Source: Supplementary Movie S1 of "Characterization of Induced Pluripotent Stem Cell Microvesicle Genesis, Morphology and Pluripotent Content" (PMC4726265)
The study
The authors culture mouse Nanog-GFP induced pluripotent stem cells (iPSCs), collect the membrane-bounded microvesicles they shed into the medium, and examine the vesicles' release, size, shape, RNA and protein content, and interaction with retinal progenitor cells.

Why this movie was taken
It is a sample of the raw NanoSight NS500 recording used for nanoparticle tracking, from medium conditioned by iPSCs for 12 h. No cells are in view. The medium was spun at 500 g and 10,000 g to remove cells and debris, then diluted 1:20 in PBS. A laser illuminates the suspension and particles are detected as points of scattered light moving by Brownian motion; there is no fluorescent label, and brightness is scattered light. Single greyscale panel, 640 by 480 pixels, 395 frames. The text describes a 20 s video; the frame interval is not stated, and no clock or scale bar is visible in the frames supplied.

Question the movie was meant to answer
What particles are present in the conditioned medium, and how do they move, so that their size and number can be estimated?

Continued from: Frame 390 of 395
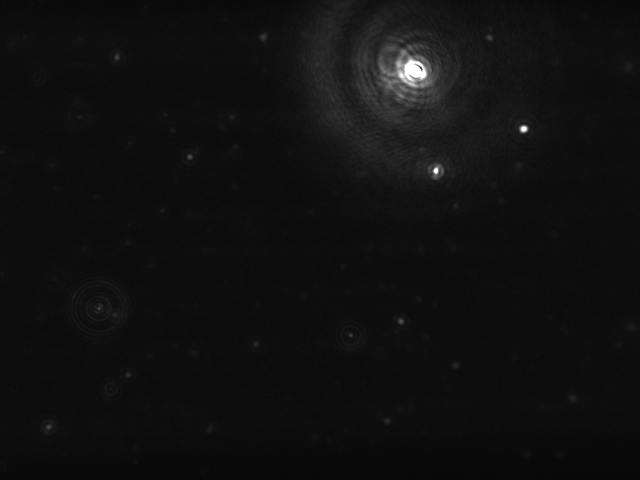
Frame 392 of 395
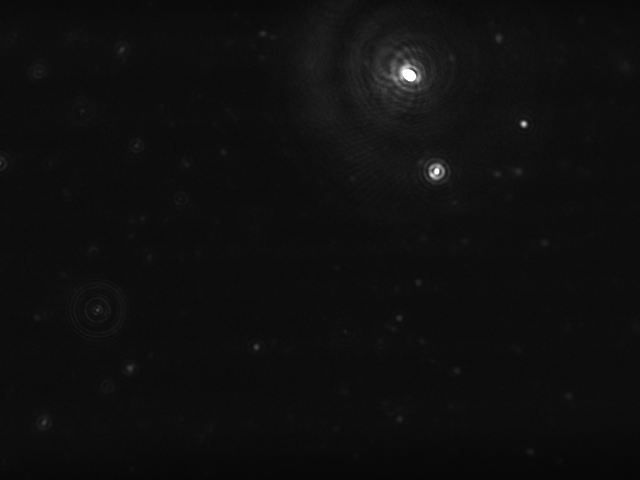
The brightest body near the upper edge is probably still tumbling as it diffuses. In about 0.1 s (if the video lasts 20 s) its lopsided halo weakened and its core shrank to a compact, oblique shape, while it stepped slightly left and down. The dark arc inside the core thinned and then disappeared, which supports interference or detector overload over a vesicle membrane. The ringed scatterer below changed the opposite way, its rings becoming brighter and more even with almost no travel, so the two again switch independently. Changing glare from the bright body may contribute a little.

The edge particle at lower left stepped inward and up, then back outward. That reversal makes its earlier inward course look like chance diffusion, not drift. At upper left, a focused particle dimmed nearly in place as a faint ringed neighbour became clearer, so joining them would invent a jump. Near the centre, a ringed particle faded from view without visible fusion or rupture.

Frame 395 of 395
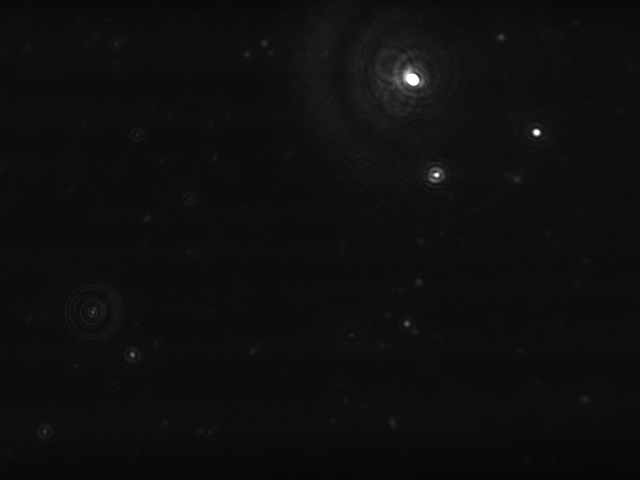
The particles are still diffusing independently as the recording ends. Over about 0.15 s (if the video lasts 20 s), the focused particle at right stepped right and down while a lower-left one moved upward and the wide-ringed one shifted outward, so no strong common flow is evident; a drift much smaller than single thermal steps would not show over so few frames. The right-hand particle also brightened to near saturation, probably by turning or entering stronger light.

The upper-edge body's core stretched obliquely and then became compact again as its halo weakened. The ringed body became lopsided, evened out, then turned uneven and dim with little travel. Both still fit tumbling clusters or debris. At upper left, a focused particle briefly became two-lobed before fading, as a turning doublet or two unresolved vesicles might.

The ringed particle near the centre that I reported as fading from view returned, almost vanished and returned again nearby, so it had not left. For sizing iPSC vesicles, linked displacements remain more useful than brightness, provided tracks bridge such gaps correctly.

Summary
IPSCs shed vesicles by budding from the plasma membrane and by releasing exosomes. This movie shows the particles left in their conditioned medium, after release, as water molecules jostle them. Times assume 395 frames span 20 s.

Throughout, many faint, probably smaller particles moved fast while a few intense scatterers wandered slowly. Their mean-squared displacement rose roughly in proportion to time, as free diffusion predicts, even for the two large upper bodies, so neither looks fixed to a surface. The central blinker flared and faded by itself, with a separate ringed neighbour resolved beside it (frames 46–136, about 2–7 s). Close pairs met and parted (frames 176–236, about 9–12 s) without demonstrated fusion. The ringed upper scatterer surged for only a frame or two at a time (frames 120, 126, 247, 254, 284, 300, 366 and 378 among others) and swapped brightness with its neighbour (frames 327–359, about 17–18 s). Two lobes changed from stacked to side by side across one such surge (frames 365–367, about 18.5 s), best explained by a tumbling cluster or debris.

Linked tracks also reveal a weak rightward drift, about 2% of a single step per frame. It is invisible over short intervals but probably helped carry both large bodies rightward over the movie.

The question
The movie answers partly. It shows a mixed suspension of dozens of faint particles and a few intense scatterers, mostly well separated (frame 1). They move in irregular, largely independent steps, as Brownian motion predicts. The faint points diffuse at least four times faster than the ringed upper body, implying a hydrodynamic diameter at least four times smaller.

It does not show what the particles are. Unlabelled scattering cannot separate microvesicles from exosomes, lipoproteins, debris or protein aggregates (PMC11477862), nor an aggregate of vesicles from one large vesicle (PMC3760643). Actual diameters and concentration need frame interval, pixel scale, temperature, viscosity, detection volume, drift and dilution correction. Blinking (frames 247–251), false links (frame 75) and glare would bias sizes and counts.

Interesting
1. The large upper bodies flickered independently and changed shape (frames 247–251, 365–367). They may be vesicle clusters, irregular vesicles or debris; I am moderately confident of irregularity but not of vesicle identity. Their brightness changed sharply between frames yet kept some memory for about a second, longer than tumbling of a body a few hundred nanometres across should last, so uneven light or depth probably adds a slower change. Cryo-electron microscopy, membrane dye, detergent lysis and unconditioned-medium controls could test this.

2. Several pairs came close and separated (frames 194, 236, 359), while one stayed close for about 1.5 s without visible fusion (frames 277–308). Surface charge or glycans might keep vesicles from sticking, but confidence is low because the particles may have been at different depths. Three-dimensional tracking, zeta potential and mixing differently labelled vesicles, with glycans trimmed or salt varied, would help.

3. Brightness and mobility did not rank particles the same way: the ringed upper body was usually dimmer than its neighbour yet diffused more slowly. Cargo density or composition might differ between particles, but orientation or illumination could explain this; confidence is low. Calibrated scattering combined with diffusion could estimate refractive index, then density-gradient fractions could be checked for membrane proteins and RNA.

